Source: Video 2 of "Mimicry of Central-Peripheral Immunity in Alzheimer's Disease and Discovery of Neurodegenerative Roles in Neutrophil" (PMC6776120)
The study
The authors build a microfluidic device to study how human microglia and human neutrophils affect each other in conditions modelling Alzheimer's disease. A central circular compartment is joined to a surrounding annular compartment by narrow microchannels (10 µm wide, 5 µm high, 500 µm long) that act as a mechanical barrier.

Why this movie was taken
It is one of two movies of neutrophils with microglia treated with soluble amyloid-beta (Abeta42, 22 nM); another movie shows untreated microglia. SV40-immortalised human adult microglia (red membrane dye, PKH26) were cultured with Abeta in the central compartment (left). Freshly isolated human blood neutrophils (green membrane dye, PKH67) were then loaded into the annular compartment (right). The striped blocks between them are the microchannels. Fluorescence is overlaid on a transmitted-light image, one panel, 10x objective. The printed clock runs from 0 to 119 min, about 3 min per frame (the methods state 15 min intervals for 6 h). Scale bar 20 µm. The number of microglia in this device is not stated.

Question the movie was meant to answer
How do neutrophils behave, in position, movement and shape, when the central compartment holds Abeta-treated microglia?

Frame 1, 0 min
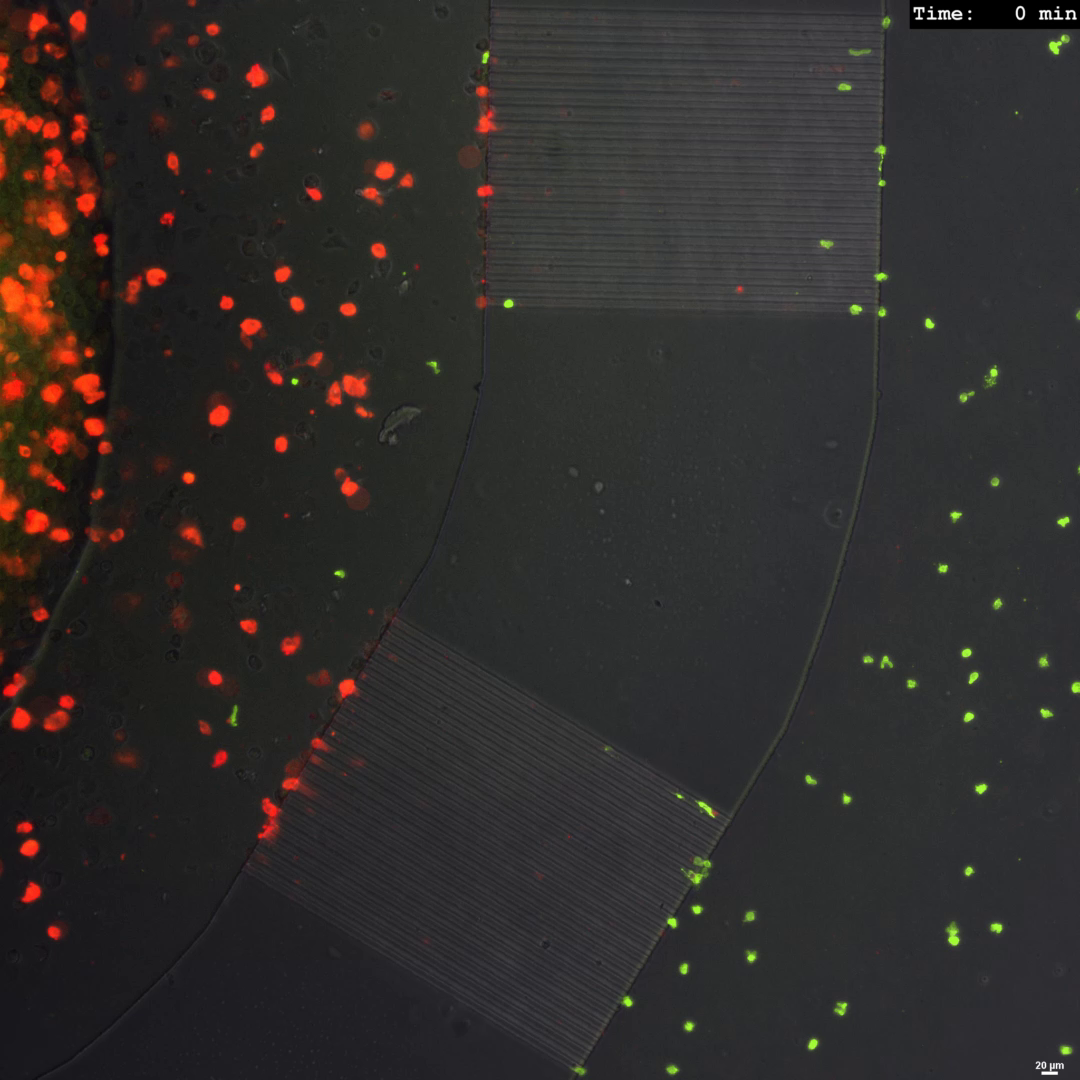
Human microglia are the brain's resident immune cells, and here they sit with soluble Abeta in the central chamber while blood neutrophils wait in the outer ring. From other work, activated microglia release chemoattractants such as IL-8, which neutrophils sense through G-protein-coupled receptors; they then polarise, with an actin-rich front and a contractile rear. The channels, 5 µm high, are lower than a neutrophil is wide, so a cell must deform to cross, and their narrowness should help sustain any gradient diffusing outward. The experiment asks whether neutrophils are recruited, and what they do on arrival.

At clock zero most PKH67-labelled neutrophils are still in the outer ring, many compact and rounded, a few irregular and possibly already polarising. Others line the outer channel mouths, and several are inside, some stretched along the channel axis as confinement would require. Two are at or near the inner exits and about four already lie among the microglia, so entry probably began before the clock started, though loading flow could have carried some in. The PKH26-labelled microglia are densely packed at the centre and sparser toward the barrier, mostly rounded or stubby, with some gathered at the inner mouths. A single frame cannot show directed movement, and without the untreated device it cannot tie these positions to Abeta.

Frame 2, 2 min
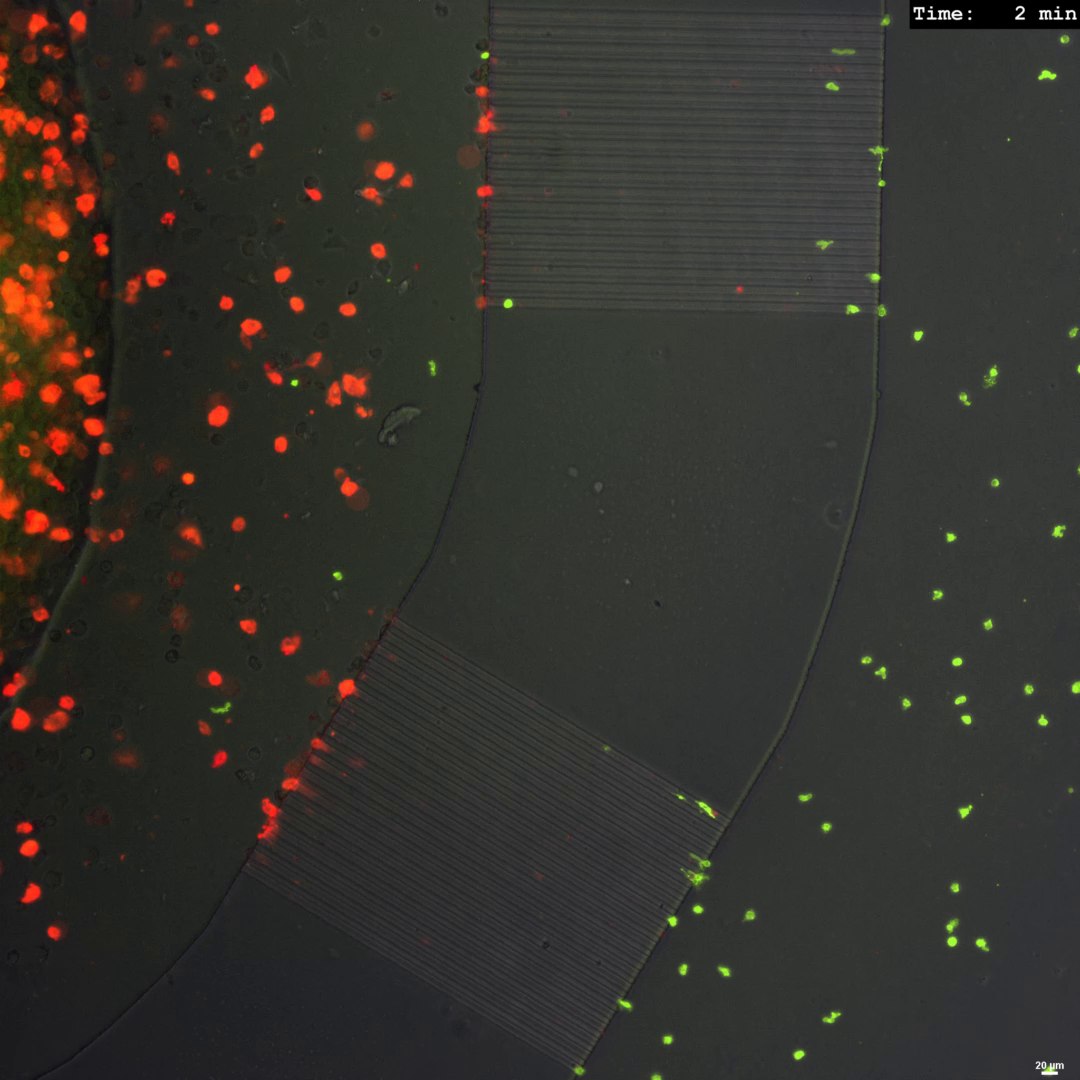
The neutrophils are crawling and entering the channels already, so recruitment was under way when filming began. Near the outer end of the upper block, two PKH67-labelled cells move about 15 to 20 µm inward along their channels. A third slips in from its mouth, while cells at both barriers hold thin extensions inside. Confined advance like this is probably driven by actin polymerisation at the front and myosin contraction behind.

In the open ring, many neutrophils shift by up to about 40 µm, mostly in a shared direction along the ring's curve and partly toward the barrier, while neighbours stay put. Their changing outlines suggest active motility, but such a common heading also fits residual flow carrying weakly attached cells, so I would not call it chemotaxis yet.

Among the microglia, one neutrophil reorients and moves roughly 15 to 20 µm, another reshapes almost in place, and two barely move. The microglia do not visibly respond.

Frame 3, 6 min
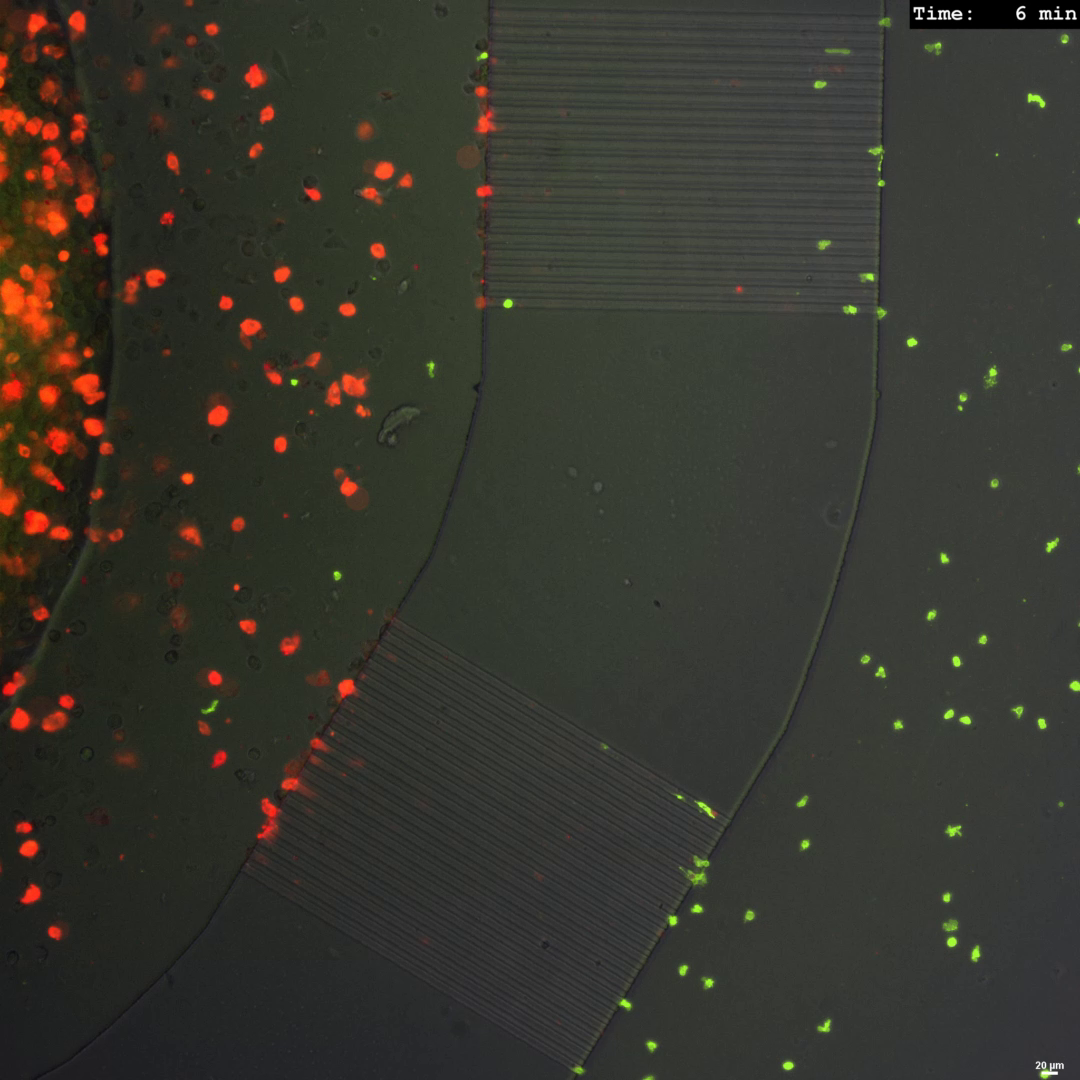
The neutrophils keep moving inward through the upper channels, but at very different rates, so recruitment is gradual and uneven. The fastest PKH67-labelled cell there advances about 15 µm, the one that entered last time goes about 10 µm deeper, and another stays in place while shortening from a stretched to a compact form, perhaps between cycles of protrusion and contraction. At the lower block, neutrophils at the mouths reshape without clearly advancing.

In the open ring, many neutrophils again shift together, up to about 35 µm. That is roughly 10 µm/min, a typical neutrophil crawling speed, and several change outline as they go, which supports active motility. Yet even cells beside the upper block head along the ring rather than toward its mouths, so drift could still bias them. Some neighbours, including one smooth, round cell, hold still, probably through firmer adhesion.

Among the microglia, one polarised neutrophil crawls another 15 µm or so deeper, while the microglia look unchanged.

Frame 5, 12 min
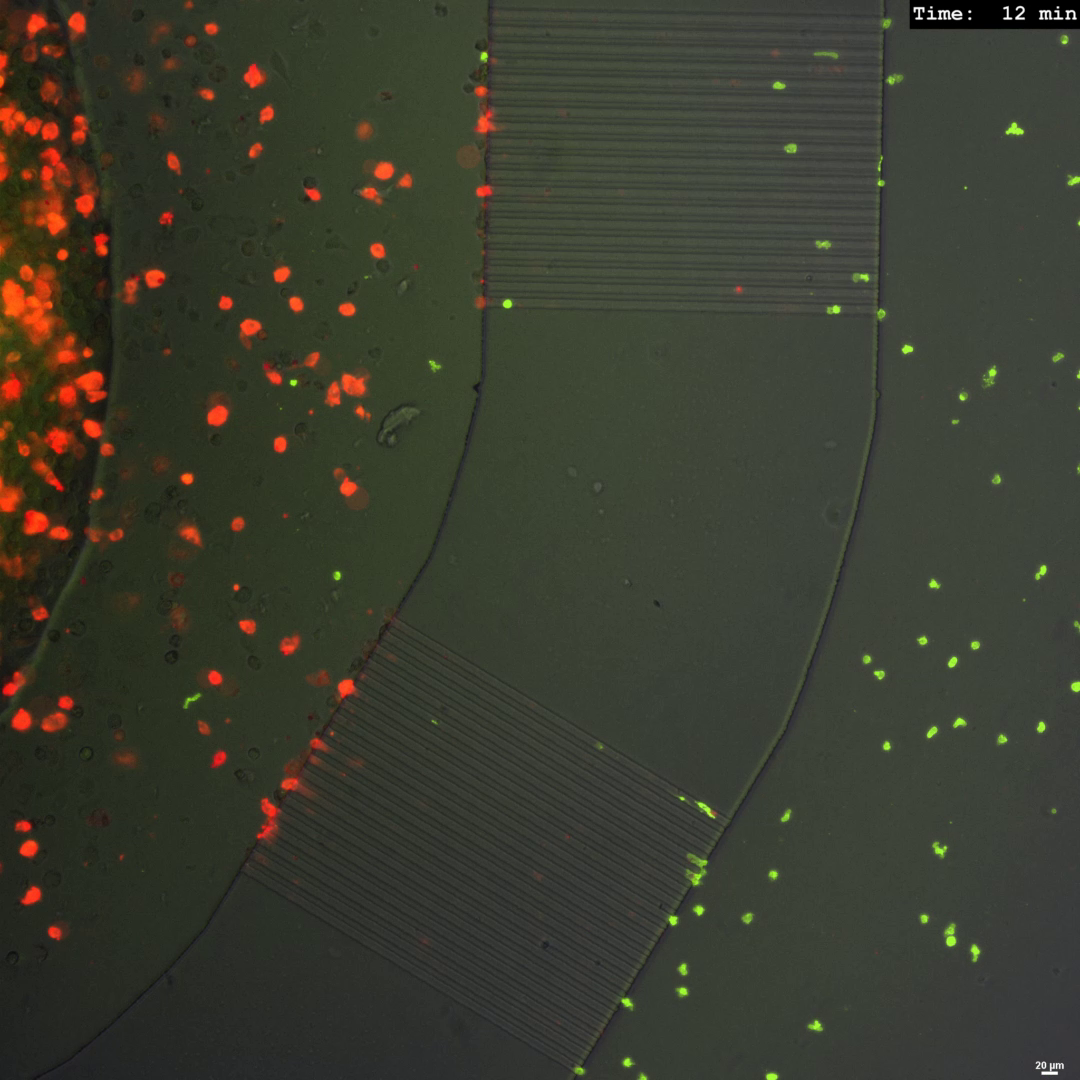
Channel entry is now fast for at least one neutrophil. A PKH67-labelled cell sits at an upper outer mouth through 8 min, then is gone, and a compact cell lies roughly 100 µm along the matching channel. If this is the same cell, as seems likely, it moved at some 25 µm/min, well above the speeds so far, perhaps because confinement helps hold one stable front. Another advances about 50 µm and two others about 15 to 20 µm, while one only reshapes. At the lower block, cells at the mouths extend inward without fully entering.

In the open ring the shared heading continues, but one neutrophil beside the upper block now turns and travels about 60 µm to the barrier wall. That weakens my earlier remark that cells there bypass the mouths, though it does not rule out flow.

Among the microglia, the elongated neutrophil crawls about 25 µm deeper, another rearranges its protrusions almost in place, and two compact ones stay still. The microglia show no clear change.

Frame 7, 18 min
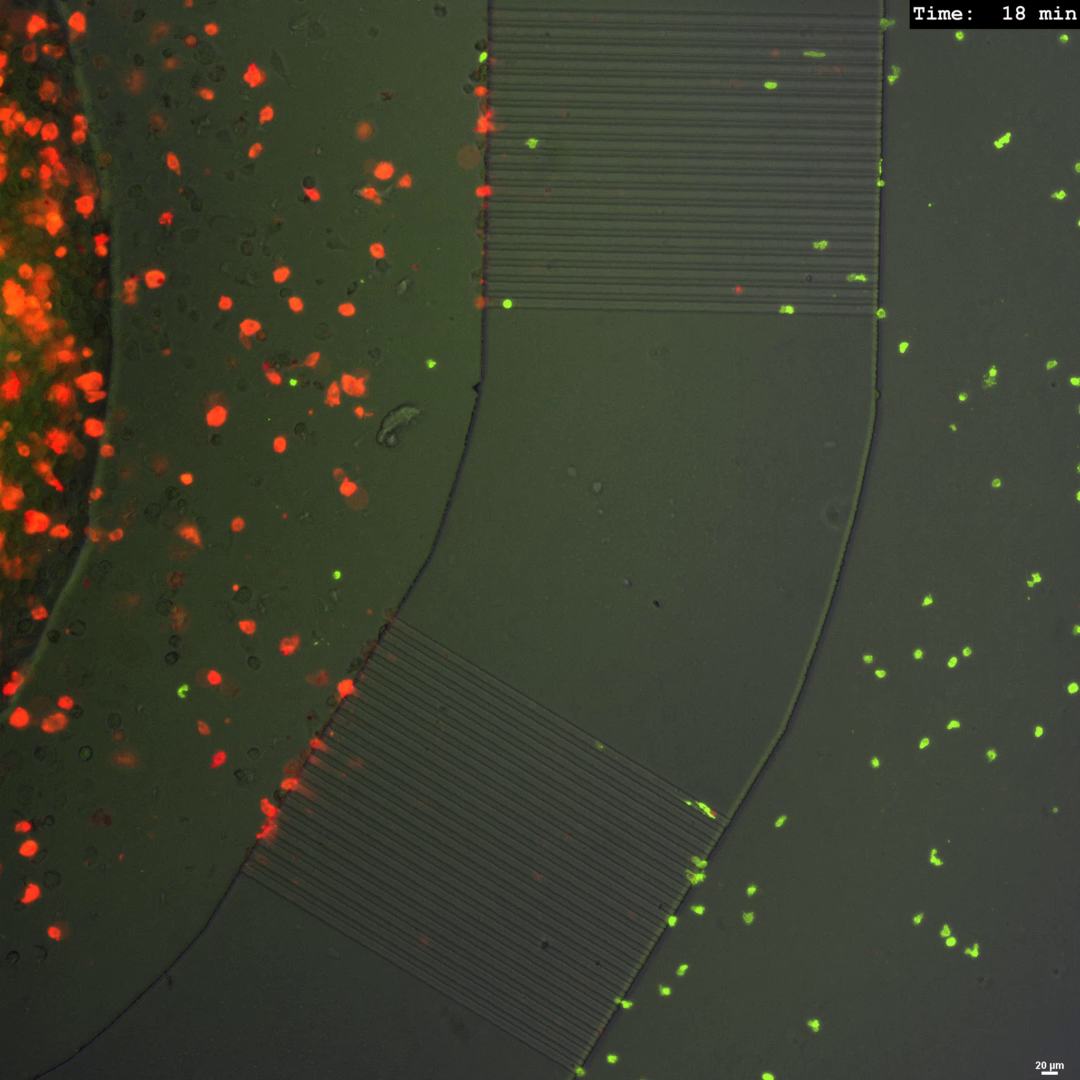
At least one neutrophil has now nearly crossed the barrier. The PKH67-labelled cell that moved fast in the upper block covers about 250 µm of its channel by 15 min and another 75 µm by 18 min, stopping short of the inner mouth. If this is one cell, the first step averages roughly 80 µm/min, faster than neutrophils usually crawl, so my earlier idea of a confinement-stabilised front is probably not enough. Fluid moving through that channel may have pushed it, with the slower second step closer to active migration.

The lowest channel shows a more plausible crawl: its neutrophil advances about 60 µm, faster in the second half. Two others gain 10 to 15 µm, while the rest hardly move.

Ring neutrophils still head along the curve and toward the barrier, now at most about 35 µm in 6 min, slower than before, as fading flow or firmer adhesion would predict.

Among the microglia, the elongated neutrophil advances about 15 µm and curls, perhaps turning, and another rounds up. The microglia look unchanged.

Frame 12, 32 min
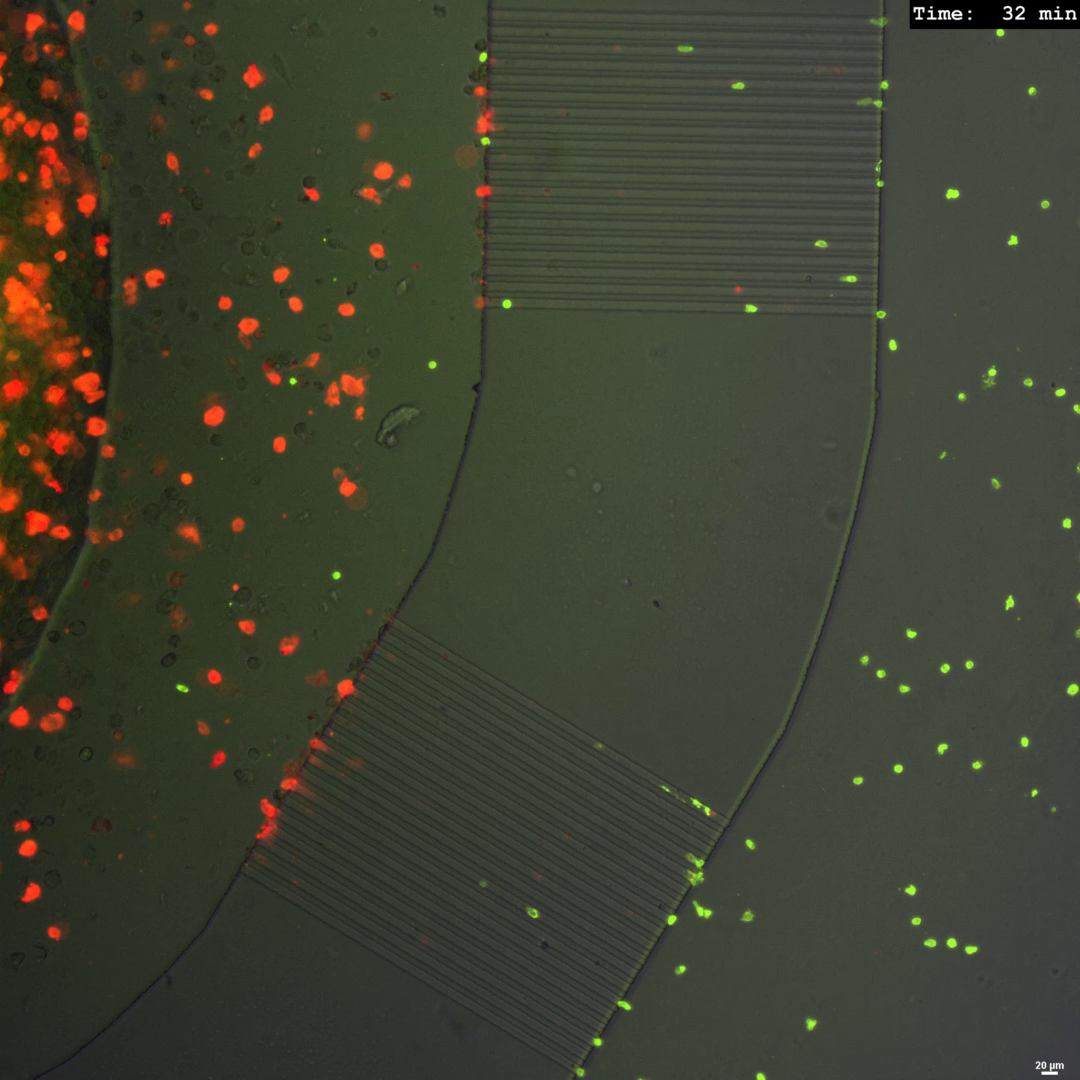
The first neutrophil tracked across the barrier now reaches the inner mouth, near the microglia gathered there. It covers the last 60 µm or so at up to about 10 µm/min, a normal crawling pace, arrives by 29 min and stays. Higher in the upper block, another PKH67-labelled cell starts slowly, accelerates to roughly 25 µm/min, then nearly stalls after about 165 µm. Such bursts and pauses suggest repeated polarisation. Two more gain about 40 to 45 µm, one of them stalling by 29 min, while two channel neighbours barely move.

In the lower block, one neutrophil disappears from beside an outer mouth between 21 and 23 min, and one appears some 145 µm inside the matching channel, then almost stops. If it is the same cell, this second jump again suggests a push from fluid.

Outside the lower block, one neutrophil passes a stationary neighbour, travels about 65 µm toward the barrier and contacts another, more like individual migration than shared drift. Elsewhere the common drift persists, mostly slower.

Among the microglia, the curled neutrophil straightens without advancing. The microglia show no clear response.

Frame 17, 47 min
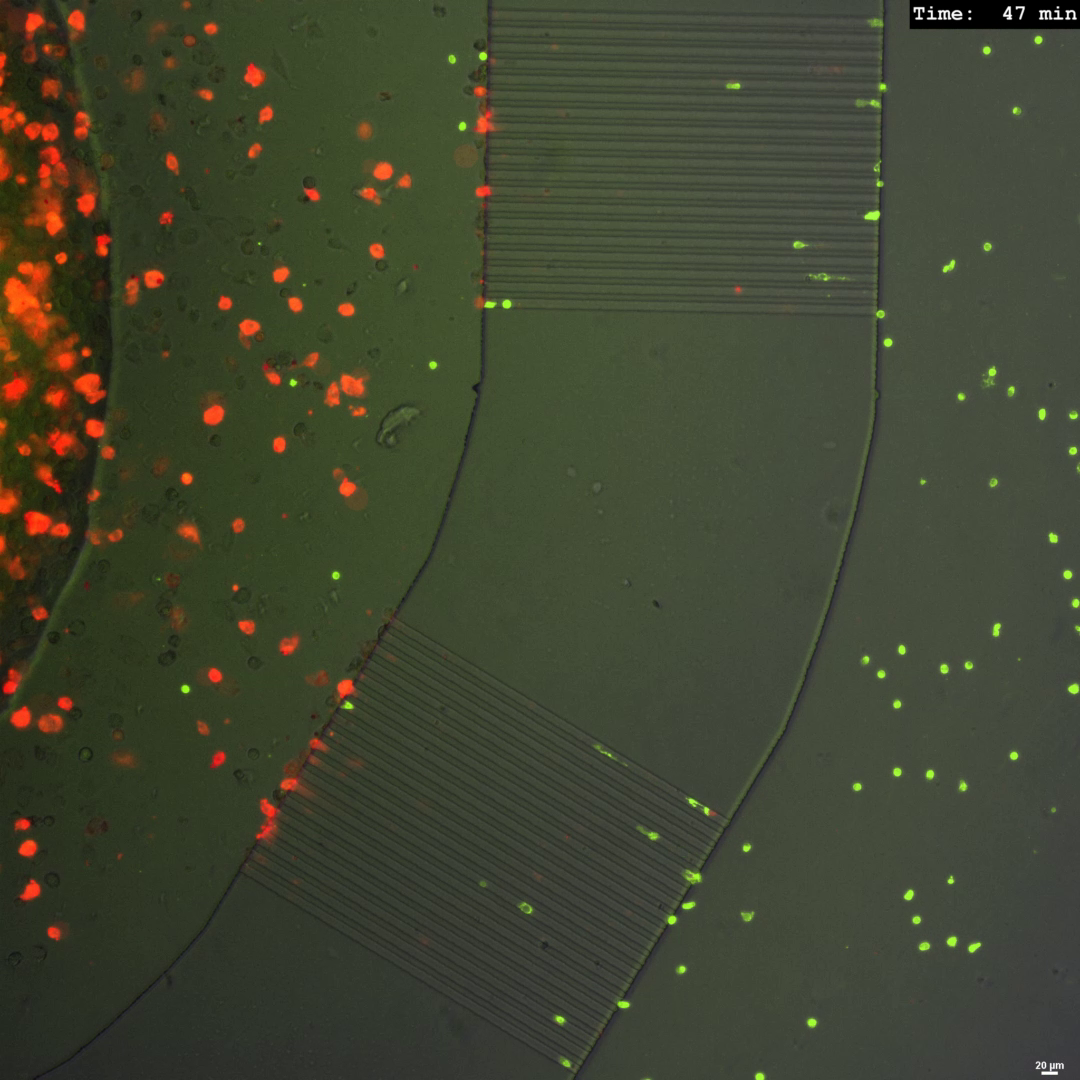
Recruitment now reaches the microglial compartment. In the upper block, one PKH67-labelled neutrophil covers the remaining 250 µm of its channel by 41 min and meets a neutrophil already at that mouth; by 44 min one of the two lies about 30 µm beyond it. By 47 min the first neutrophil tracked across the barrier leaves its own mouth and also lies about 30 µm inside.

A ring neutrophil turns toward the barrier, travels about 100 µm, accelerates to some 16 µm/min and elongates into a channel, good evidence of active migration. Several in the lower block crawl 20 to 80 µm inward.

Fluid probably still pushes some. A lower-block neutrophil, if the same cell, crosses some 350 µm in 3 min. The crawler in the upper block's lowest channel reaches nearly 50 µm/min, then by 41 min apparently squeezes past, or displaces, a round cell parked short of the inner mouth.

Most ring neutrophils, irregular until about 30 min, become round by 38 to 47 min, and the elongated one among the microglia rounds up too. Lost polarity or weaker spreading could explain this, and in the ring it happens without microglial contact. The microglia look unchanged.

